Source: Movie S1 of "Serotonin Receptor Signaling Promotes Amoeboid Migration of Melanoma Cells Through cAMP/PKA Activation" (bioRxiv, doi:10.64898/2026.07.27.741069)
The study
The authors ask how dihydroergotamine (DHE), a migraine drug that acts on serotonin receptors, and serotonin signalling affect the shape and movement of cultured melanoma cells squeezed into narrow spaces. They pay particular attention to blebs, rounded membrane protrusions driven by intracellular pressure, and sort confined cells by whether they have a large stable bleb and whether they move persistently.

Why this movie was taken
It illustrates the vertical confinement assay. A human A375 melanoma cell is held to a height of about 3 µm beneath a PDMS ceiling coated with 1% BSA, which limits adhesion. The frames are labelled DMSO, the vehicle control with no drug. The signal is shown in inverted grey (darker means more signal); it is most likely LifeAct-mEmerald, which marks F-actin, as in the matching figure, but the movie caption does not say so. Single panel. The printed clock runs from 0 to 64 min, apparently with 8 min between frames. No scale bar is visible.

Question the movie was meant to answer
What shape does an untreated A375 cell take under this confinement, and does its shape or position change over time?

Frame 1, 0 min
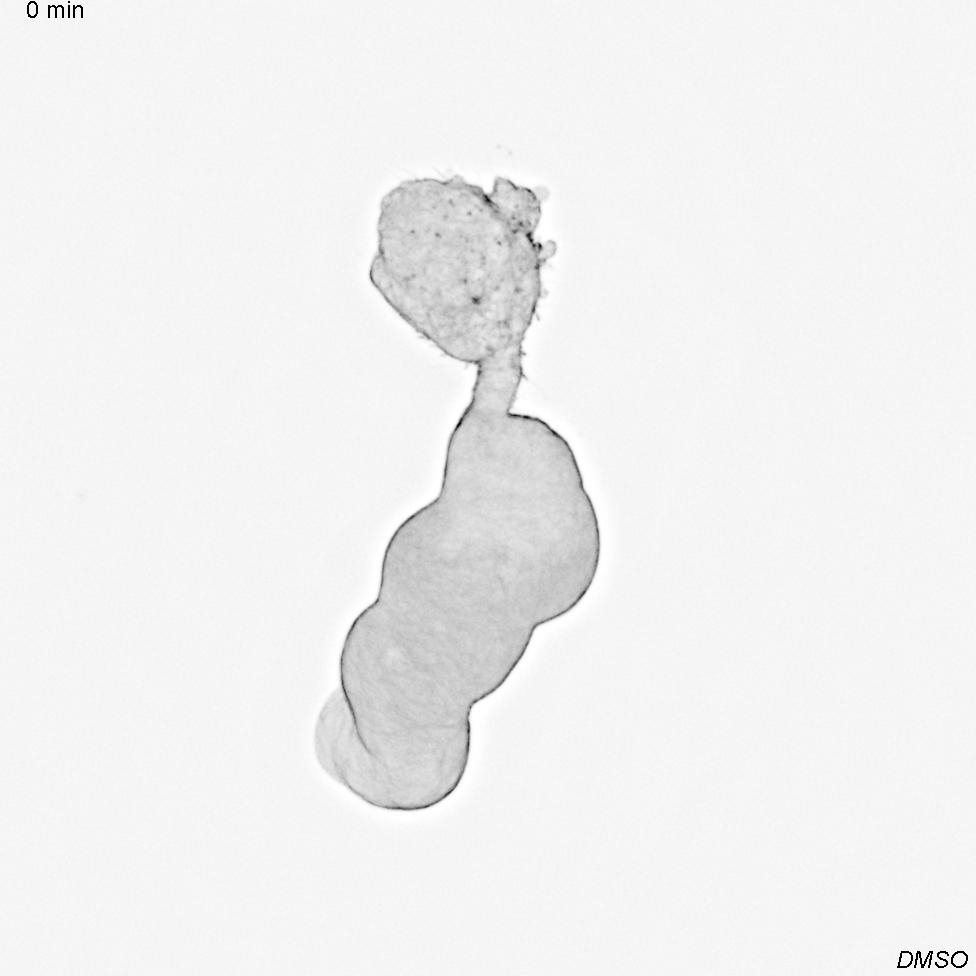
A confined A375 cell is a pressurised compartment bounded by plasma membrane over a thin actomyosin cortex. Myosin II tension in that cortex raises intracellular pressure, and where membrane detaches or the cortex breaks, cytoplasm pushes out a bleb; cortex then regrows beneath the bare membrane. In other confined, weakly adherent cells, one bleb can persist and lead, with cortical actin flowing rearward through it and a contractile neck squeezing cytoplasm forward. This vehicle-treated cell shows what that machinery does before DHE or serotonin signalling is altered.

The cell is already strongly polarised. It has put more than half its area into one large, smooth bleb, joined by a narrow neck to a smaller, rougher cell body that carries actin puncta, short bristle-like fibres and a few small blebs. The bleb's continuous actin rim, assuming the signal is LifeAct, shows that its cortex has largely reassembled, and its scalloped outline probably records successive rounds of bulging. At the end farthest from the body, a new bulge has a faint edge, while a dense actin line still crosses its base: probably the old cortex, left behind as membrane advanced. Whether the cell travels in that direction cannot be judged from one frame.

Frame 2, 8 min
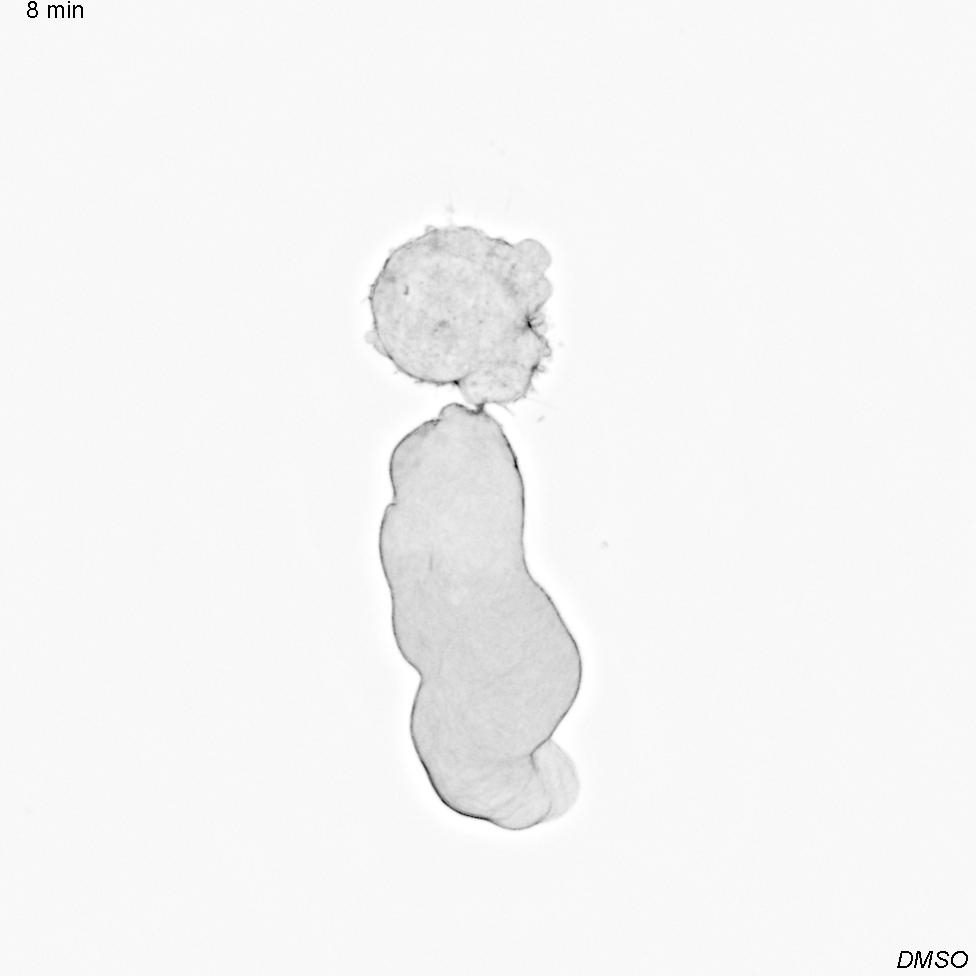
The cell is drawing its rear toward the large bleb while the bleb keeps renewing its far end. The body has moved about a quarter of its diameter toward the bleb, farther than the bleb tip has advanced, so the whole cell is slightly shorter. The tubular neck has collapsed to a short, actin-dense pinch, probably through actomyosin contraction, though whether cytoplasm can still pass is unclear. A smooth lobe now sits at the front of the body, just behind the pinch, and may be the old tube drawn back into it. Fine fibres trailing behind the body look like retraction fibres from weak remaining contacts.

At the bleb tip, the earlier bulge and the actin line across its base are gone, and a new faint-edged bulge protrudes from the opposite flank. This supports repeated cycles of membrane release and cortex regrowth that complete within 8 min. The body has rounded up around a large circular compartment, probably the nucleus. Its lobes and small blebs stay on the same side as before, now gathered around a dense actin focus, suggesting strong local contraction. One interval hints at bleb-first movement but does not establish persistence.

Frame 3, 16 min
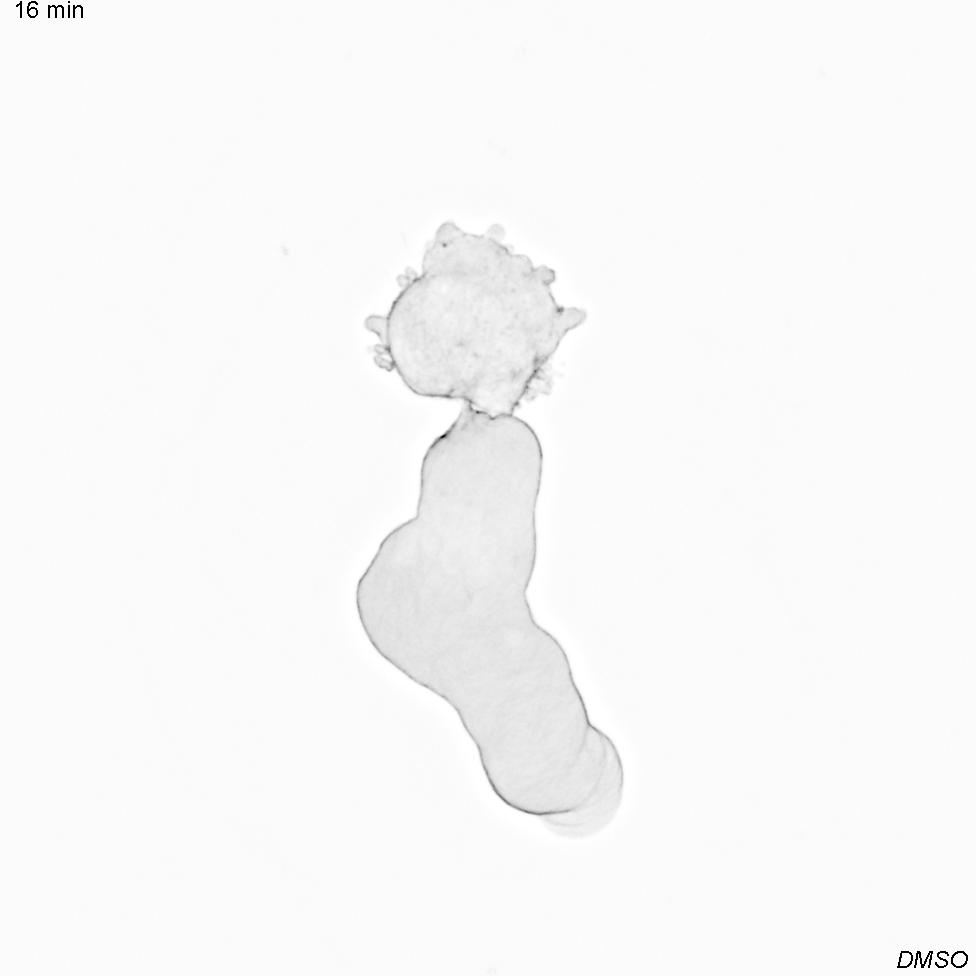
The cell keeps extending its large bleb from the same flank of the tip, bending the bleb toward that side. The bulge seen at 8 min has probably been incorporated, and a fresh faint-edged crescent lies beyond nested actin arcs. These arcs look like successive old cortices, so a new release seems to begin before the last has been fully remodelled. Probably the youngest cortex is the weakest and yields again to pressure, which would let one side set the direction.

The front lobe of the body now presses broadly against the base of the bleb, but this does not show that the neck has opened. A continuous, jagged actin line still separates the two across most of the contact, with a small gap of outside space beside it, so they look like two closed cortices touching. The true connection is probably a narrow taper at one edge of the contact. Behind the tip, the bleb's flanks have reshaped, showing that its cortex is deformable even though the bleb itself persists.

The body carries small blebs around much of its edge but has barely moved forward, while the tip has shifted farther, mostly sideways. This interval therefore shows bleb remodelling more than whole-cell migration.

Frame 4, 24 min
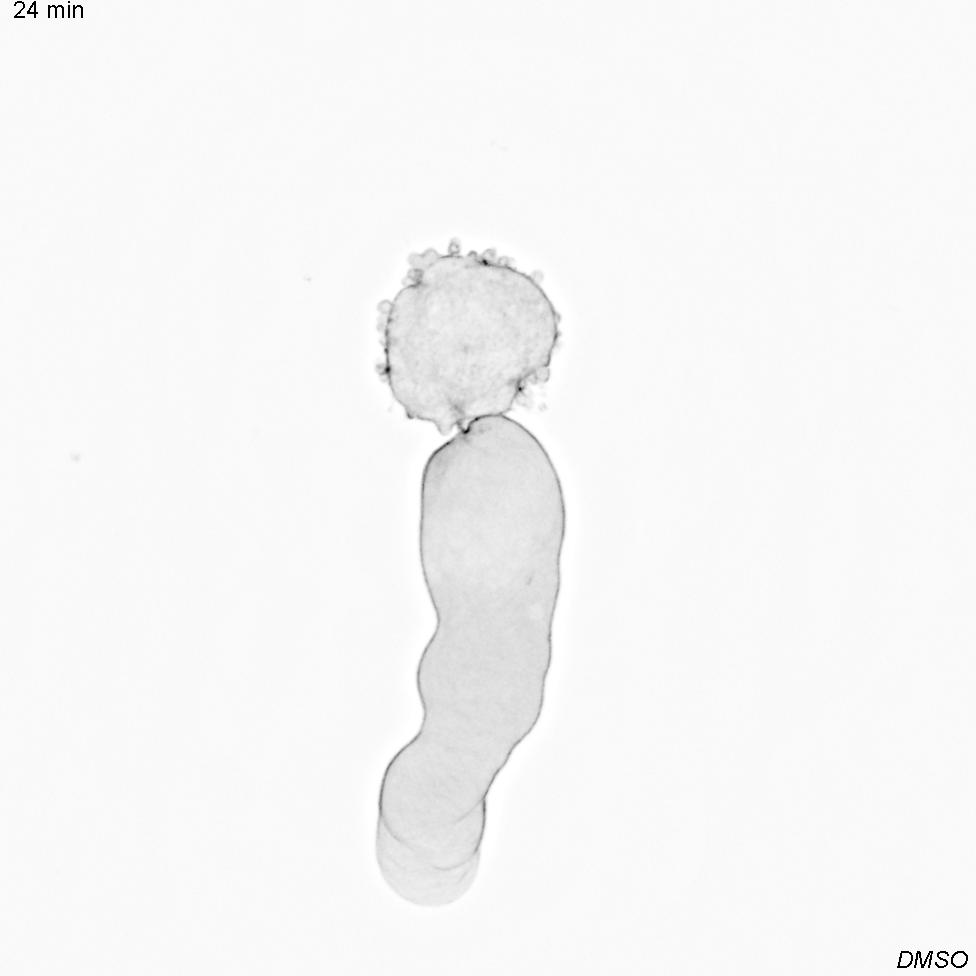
The cell is lengthening from the bleb tip, but it has changed direction: growth has swung from one flank of the tip to the other. The tip has again advanced much farther than the body. Its newest cap, weakly marked by actin, spans nearly the full width of the tip beyond nested arcs, consistent with repeated cortical release and regrowth. This weakens my suggestion that the youngest cortex fixes one side as the leading side; the tip stays the growth zone, but its weakest point apparently shifts.

Farther back, the broad side bulge has disappeared and the bleb is now a straighter tube. Cortical tension probably redistributed cytoplasm within the bleb toward the tip, without needing much supply from the body. The neck is marked by a small actin-dense focus, and beside it the body and bleb still abut, each behind its own actin rim. That fits a connection that stays narrow while the two parts press together.

The body has advanced slightly and rounded up as its rear lobe flattened, while small blebs still ring its rear and sides. It remains pressurised, but overall migration is modest.

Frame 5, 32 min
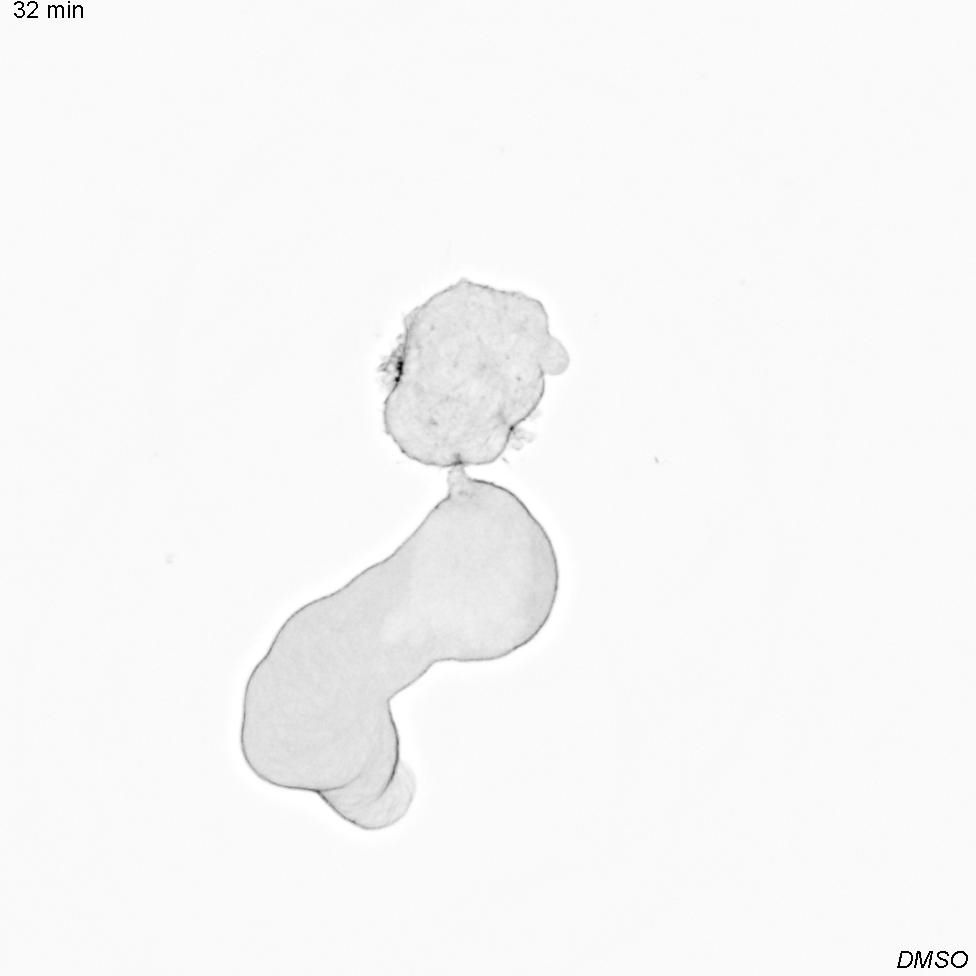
The cell is shortening and bending its large bleb while the body follows. The body has advanced by about a fifth of its diameter, but the bleb's far end has pulled back and its front half has swung to one side, so the straight tube of 24 min was transient. The bleb covers a broadly similar area, with wider lobes at its base and front. That suggests cytoplasm was redistributed within a deformable cortex rather than lost. Buckling under cortical tension or a sideways release followed by retraction of the old tip could each explain the bend; 8 min sampling cannot separate them.

A new faint-edged bulge beyond nested actin arcs now points back toward the opposite flank, so release continues at the distal end while its direction keeps switching. The neck has drawn out into a short, thin tube, with actin concentrated where it meets the body.

The body has lost most of its small rear blebs. It keeps one larger side bleb, a tight cluster of tiny blebs over dense actin on the opposite side, and a smaller cluster over an actin focus near the neck. Contraction has probably become more localised.

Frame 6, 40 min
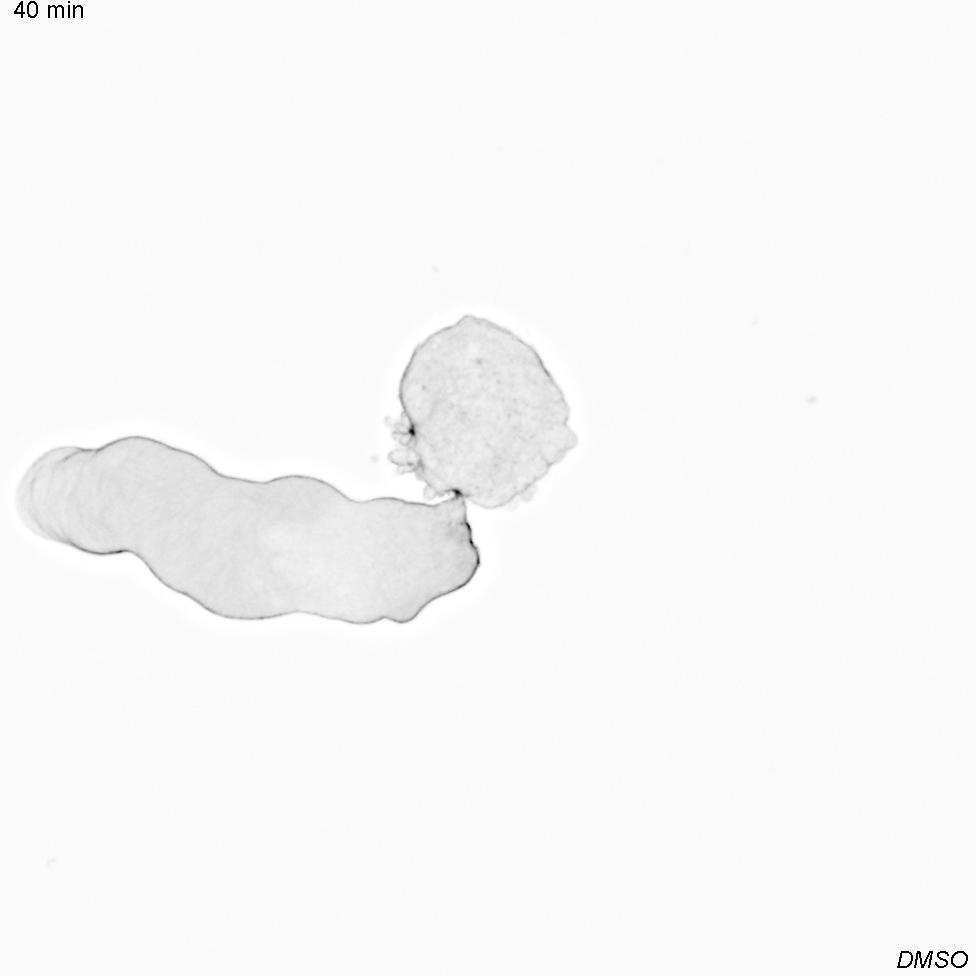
The cell has made its sharpest turn yet: its large bleb now lies almost crosswise to its former axis, with the old distal end withdrawn. The bleb could have pivoted about its narrow neck, with little adhesion to resist it, or burst out through the outer flank while the old tip emptied; 8 min sampling cannot decide.

At the new tip, several closely spaced actin arcs sit behind a faint edge, suggesting repeated small releases in the same direction rather than one large bulge. At the opposite end, the broad basal lobe has shrunk, and its edge is crinkled and actin-dense. Contraction there probably drove cytoplasm toward the tip, as the bleb's area seems broadly maintained.

The neck tube has shortened to a wedge ending in a dense actin focus. The body has advanced about a quarter of its diameter toward the bleb's base, and its small blebs cluster around actin foci on the side facing the bleb. The two-part shape persists, but its leading direction does not.

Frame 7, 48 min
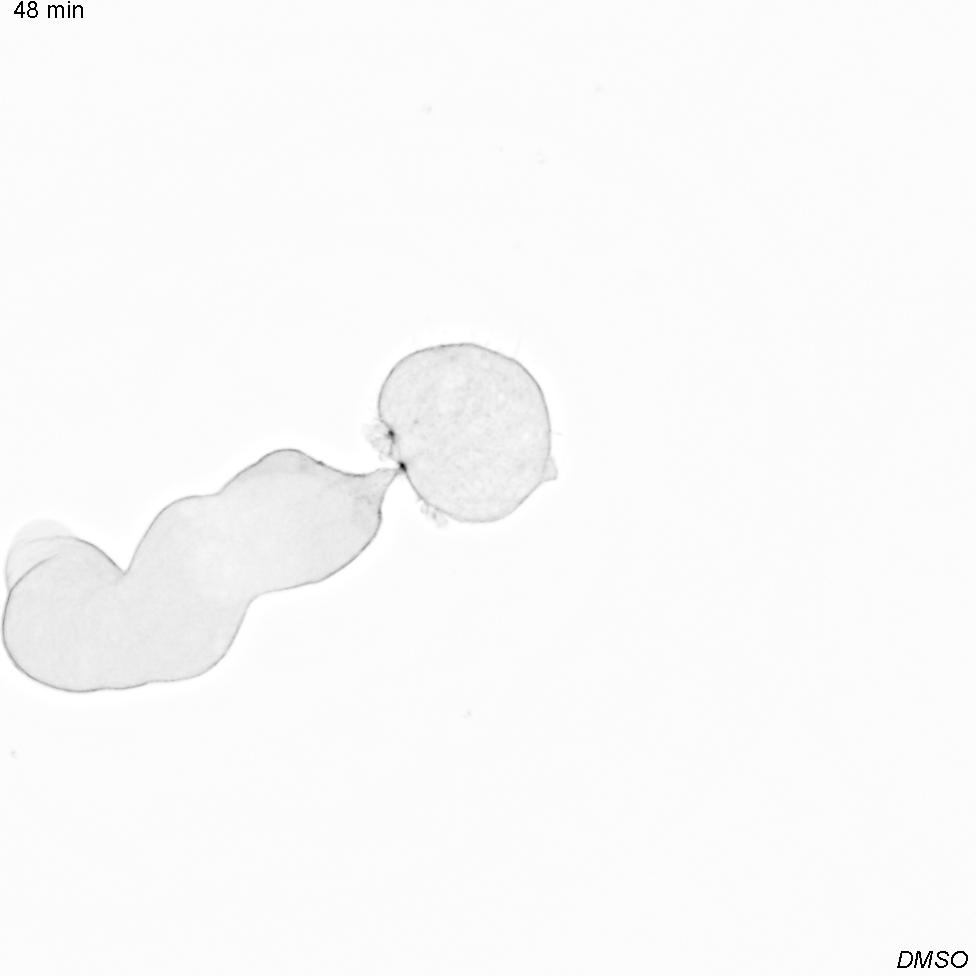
The cell is pulling the base of its large bleb forward and realigning the bleb with the neck, so the crosswise posture of 40 min was temporary. The crinkled, actin-dense basal lobe has gone, leaving a smooth taper that ends at a dense actin focus on the body. This fits my earlier suggestion that contraction there drives cytoplasm distally, since the bleb's area looks broadly unchanged.

The tip has gained little reach. Instead, the distal half has swollen to one side into a broad lobe, folding the bleb at a sharp cleft on the opposite flank. A new faint-edged bulge beyond actin arcs emerges on the cleft side of that lobe, so release has switched flank again.

The body has advanced modestly and become rounder and smoother, with its remaining small blebs mostly beside actin foci near the neck. Fine fibres at its rear may be retraction fibres. Contraction probably remains concentrated around the neck, with the body following a bleb that lasts while its direction changes.

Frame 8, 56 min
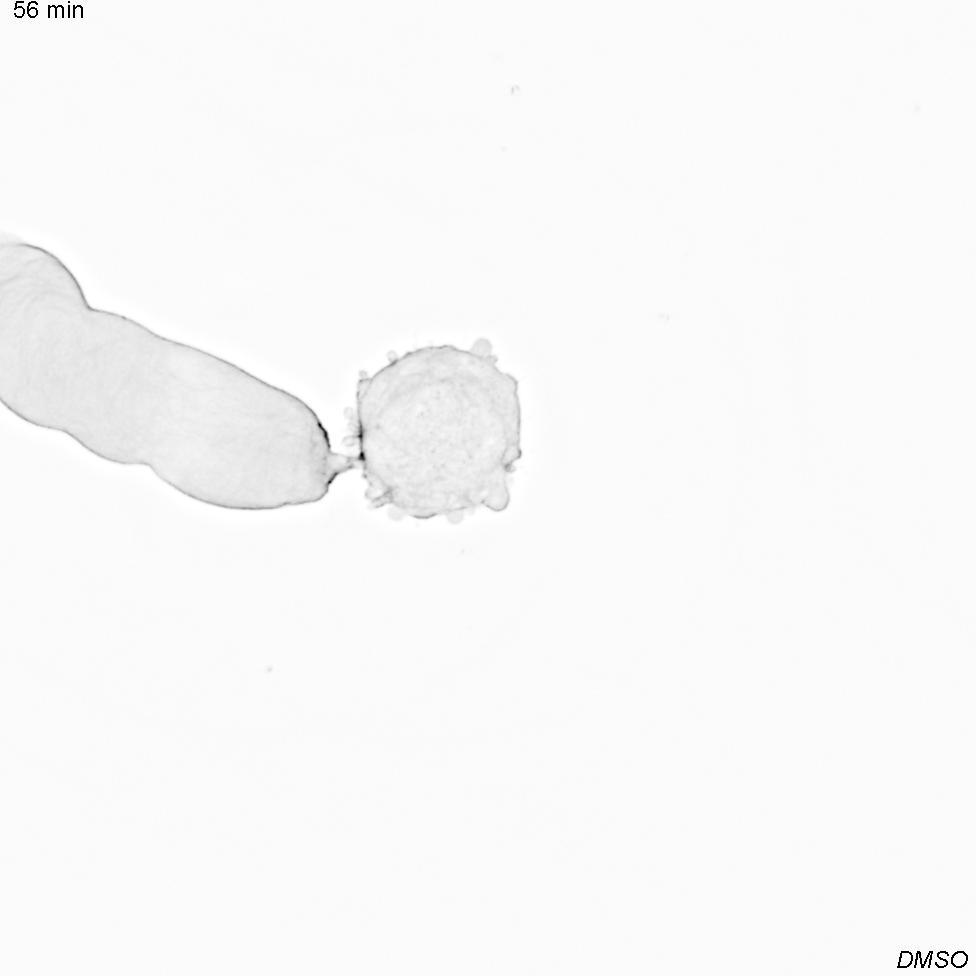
The cell has swung its large bleb through roughly 50–60° toward the flank that carried the new bulge at 48 min. The folded distal lobe is gone, the bleb is nearly straight, and actin arcs lie behind a faint edge at the new front. Continued release on that flank while the old lobe emptied would explain the turn, but pivoting about the narrow neck could contribute. The tip now leaves the field, so its full reach and the bleb's area can no longer be judged.

The bleb's base has advanced farther than the body, drawing the neck into a thin tube. Dense, crinkled actin now caps the blunt base on both sides of the neck, consistent with rearward cortical flow and contraction there, although flow itself is not resolved.

The body has followed modestly at nearly unchanged size, with small blebs around most of its edge and the probable nucleus outlined again. My suggestion that body contraction stays concentrated near the neck was too narrow: it probably alternates between local and widespread.

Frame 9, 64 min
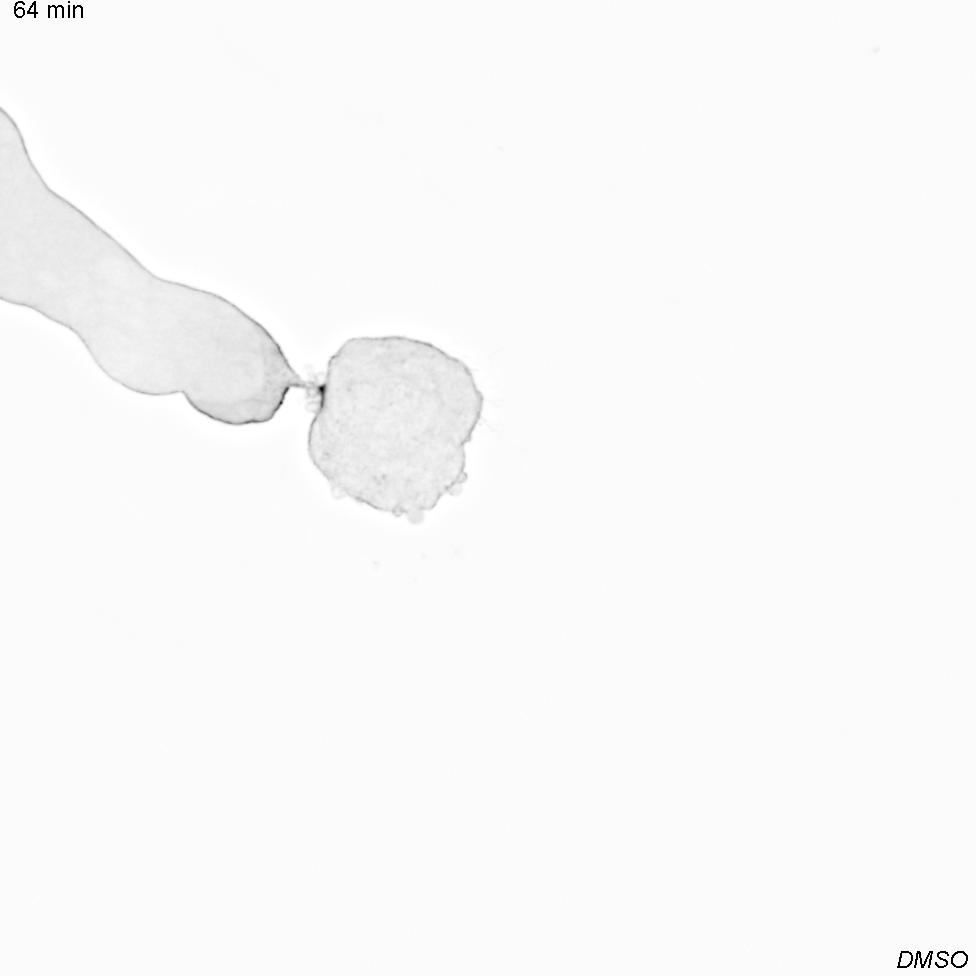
The cell is still moving bleb-first, drawing its bleb base forward and sideways while the body follows by about a quarter of its diameter. The base has moved roughly twice as far as the body and now tapers into a thinner neck, which ends at a dense actin focus ringed by small blebs. Local contraction probably persists there, though whether cytoplasm still passes is unclear.

The visible bleb is narrower, and its flank indentations sit closer to the base. If they are the same indentations, this supports rearward cortical flow, with cortex moving toward the base as the front renews. The tip is out of the field, so neither its release nor the bleb's volume can be checked.

The body has become broadly lobed and lost most of its peripheral blebs, supporting alternating contraction patterns. Over 64 min, this untreated cell has kept one large bleb and crept after it, despite the bleb's repeated bending and turning.

